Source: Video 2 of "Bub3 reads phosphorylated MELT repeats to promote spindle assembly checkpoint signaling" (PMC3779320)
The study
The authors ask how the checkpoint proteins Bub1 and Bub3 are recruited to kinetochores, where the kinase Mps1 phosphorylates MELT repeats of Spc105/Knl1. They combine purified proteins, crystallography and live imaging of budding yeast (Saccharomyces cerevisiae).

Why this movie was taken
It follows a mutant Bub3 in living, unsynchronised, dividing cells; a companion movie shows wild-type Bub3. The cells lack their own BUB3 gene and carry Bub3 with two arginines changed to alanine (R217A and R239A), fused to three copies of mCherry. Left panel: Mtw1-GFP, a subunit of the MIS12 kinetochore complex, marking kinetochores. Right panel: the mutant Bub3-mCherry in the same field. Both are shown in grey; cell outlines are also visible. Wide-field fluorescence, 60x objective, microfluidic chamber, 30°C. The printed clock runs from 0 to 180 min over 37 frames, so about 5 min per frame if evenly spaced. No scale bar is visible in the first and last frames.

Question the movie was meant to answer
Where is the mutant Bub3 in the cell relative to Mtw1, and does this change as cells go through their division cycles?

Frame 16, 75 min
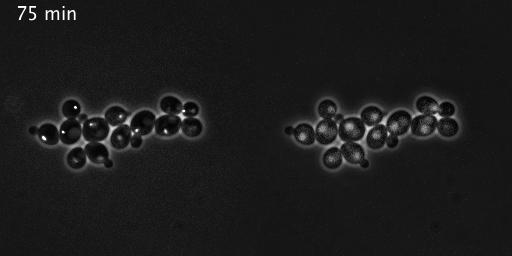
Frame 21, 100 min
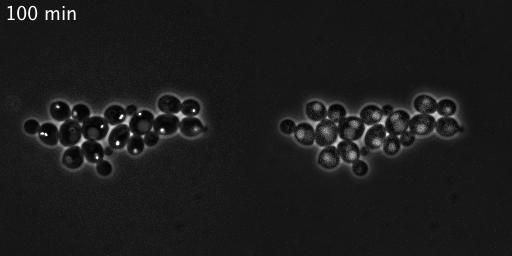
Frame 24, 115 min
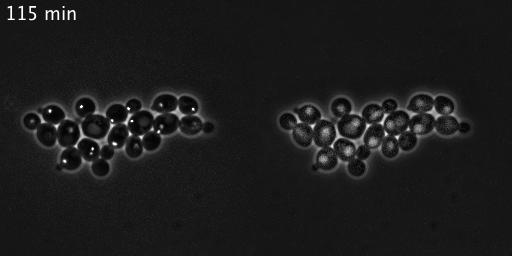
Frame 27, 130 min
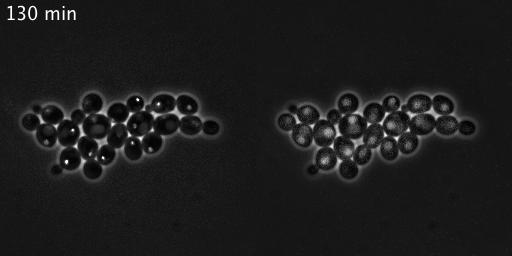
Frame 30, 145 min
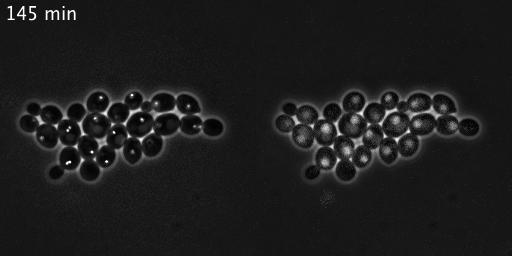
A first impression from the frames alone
One mutant-Bub3 mother holds close Mtw1 clusters for over an hour without segregating them. Seen: her bud appears at about 65 min and grows to nearly her own size. A close Mtw1 pair is resolved from about 95 min and is still on her side of the neck at 180 min, with one Bub3 patch and no band. Her previous anaphase (20-25 min) was normal, and the daughter from that division later divides. Established knowledge: impaired Bub3 docking on MELT repeats should weaken the spindle checkpoint, so a long pre-anaphase hold is not what simple loss of signalling predicts. Inference: the delay could come from a checkpoint that works without visible docking, a DNA-damage or replication response, poor Cdc20-APC/C activation (yeast lacking Bub3 have prolonged metaphase, as cited in the summary), or a chromosome gained or lost in the earlier division.

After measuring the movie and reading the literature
One mutant yeast cell stalls before chromosome separation
In the mutant-Bub3 movie one of 13 yeast cells timed from bud emergence grew a full-sized bud but kept its nucleus in the mother for at least 115 minutes, about twice as long as the slowest of the other 12, for a cause the movie cannot show.

The cause of this hold cannot be tested from the movie: it carries no securin, spindle-pole, DNA-damage or chromosome marker, one focal plane, and no bub3-null control. What can be tested is whether the hold is real, and it is.

The mother at the bottom of the left group bulges at 60 min and has a clear bud at 65 min. The bud grows from about 4 to 11 px in radius by 180 min. Her kinetochores are resolved as a pair in 7 of 19 frames from 90 min, 4-5 px apart early and 6-8 px late; 11 frames show one spot and one shows none. All lie on the mother side of the neck, and the nucleus stays a single round patch. A continuous metaphase pair is therefore an inference.

A nucleus out of focus in the bud is unlikely. From 125 to 180 min the bud's Bub3 maximum is 28-39 grey levels; three control buds rise to 68-121 on receiving a nucleus. One frame, 115 min, reads 51 in Bub3 and 47 in Mtw1, most simply phase halo. Mtw1 absence alone is weak evidence, because control buds sometimes lose that spot too.

She is 1 of 13 buds timed from emergence. The other 12 receive their nucleus in 25-60 min; she has not after 115. In the second mutant movie 1 of about 9 buds took 70-75 min. Wild-type Video 1 gives 25-55 min in about 11 buds. Wild-type Video 3, not fully scored, reaches 60-65. The rough median is 43 min here against 32 in Video 1, but scoring was by eye and unblinded, and movies differ. None of this gives a frequency.

The first reader is right that checkpoint loss alone does not predict a hold, but it is no paradox. Yeast lacking Bub3 are already known to have prolonged metaphase and missegregation (PMC11819610), and this allele fails like the null in nocodazole. That family of causes is my leading inference, about 50%. A DNA-damage or replication arrest gives the same picture, about 33%. A checkpoint working without docking is unlikely, about 7%.

Figures 5 and 6 and Figure 5 supplement 2 plot localization and nocodazole responses, not unperturbed timing. The expression blot, Figure 5 supplement 1, was not opened. The most relevant timing paper, PMC4442811, was unavailable. What is left as new is one cell: a real anecdote of a known kind, and a reason to time many.

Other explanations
(1) DNA-damage or replication checkpoint arrest, spontaneous or light-induced: about 33%. For: large bud with one undivided nucleus is its usual picture, and one unrepaired break can hold yeast before anaphase for 12-15 h (PMC11630823, abstract only). Against: neighbours in the same light divide. Untested. (2) Spindle checkpoint working without kinetochore docking: about 7%. Against: this allele re-buds and re-replicates in nocodazole like the null. (3) Spindle mechanics, nuclear position or a sick cell: about 7%. For: late separation 6-8 px and a lower spot at the neck. Against: nucleus stays one round patch, without a stretched band. (4) Bub1-Bub3 tension delay: about 2%; it needs those proteins (PMC6485967). (5) Missed nucleus or wrong bud: about 1%; three control buds and neighbour assignment argue against it.

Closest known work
Nearest paper opened: PMC11819610 (passages). Same: yeast without Bub3 have prolonged metaphase, slow growth and missegregation, unlike mad nulls. Differs: null or depleted Bub3, not the R217A/R239A docking mutant. Left as new: only one >=115 min hold in one cell of the docking mutant. PMC6485967 (opened, passages): a tension delay that requires Bub1-Bub3, so it predicts less delay. PMC11630823 and PMC7292645 (abstracts only): DNA-break arrest; MELT number against anaphase delay. PMC4442811 (Bub3 promotes Cdc20-dependent APC/C activation; known here from the reference list and summary in PMC11819610) and PMC124140 could not be opened, so whether either tests this allele is unchecked.

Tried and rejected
Unseen nucleus in the bud: Bub3 in the bud stays below that of three control buds after entry. Second bud on the same mother: the small neighbouring bud is filled at 125 min from the adjacent cell. Anaphase within the mother: no elongated nuclear band. Duplicate frames: none; sharpness rises with cell number and so is only a weak focus check. Dropped from my first version: 'most mutant cells are not clearly slow', because the rough medians (43 against 32 min) lean the other way. First montage script failed and was rerun.

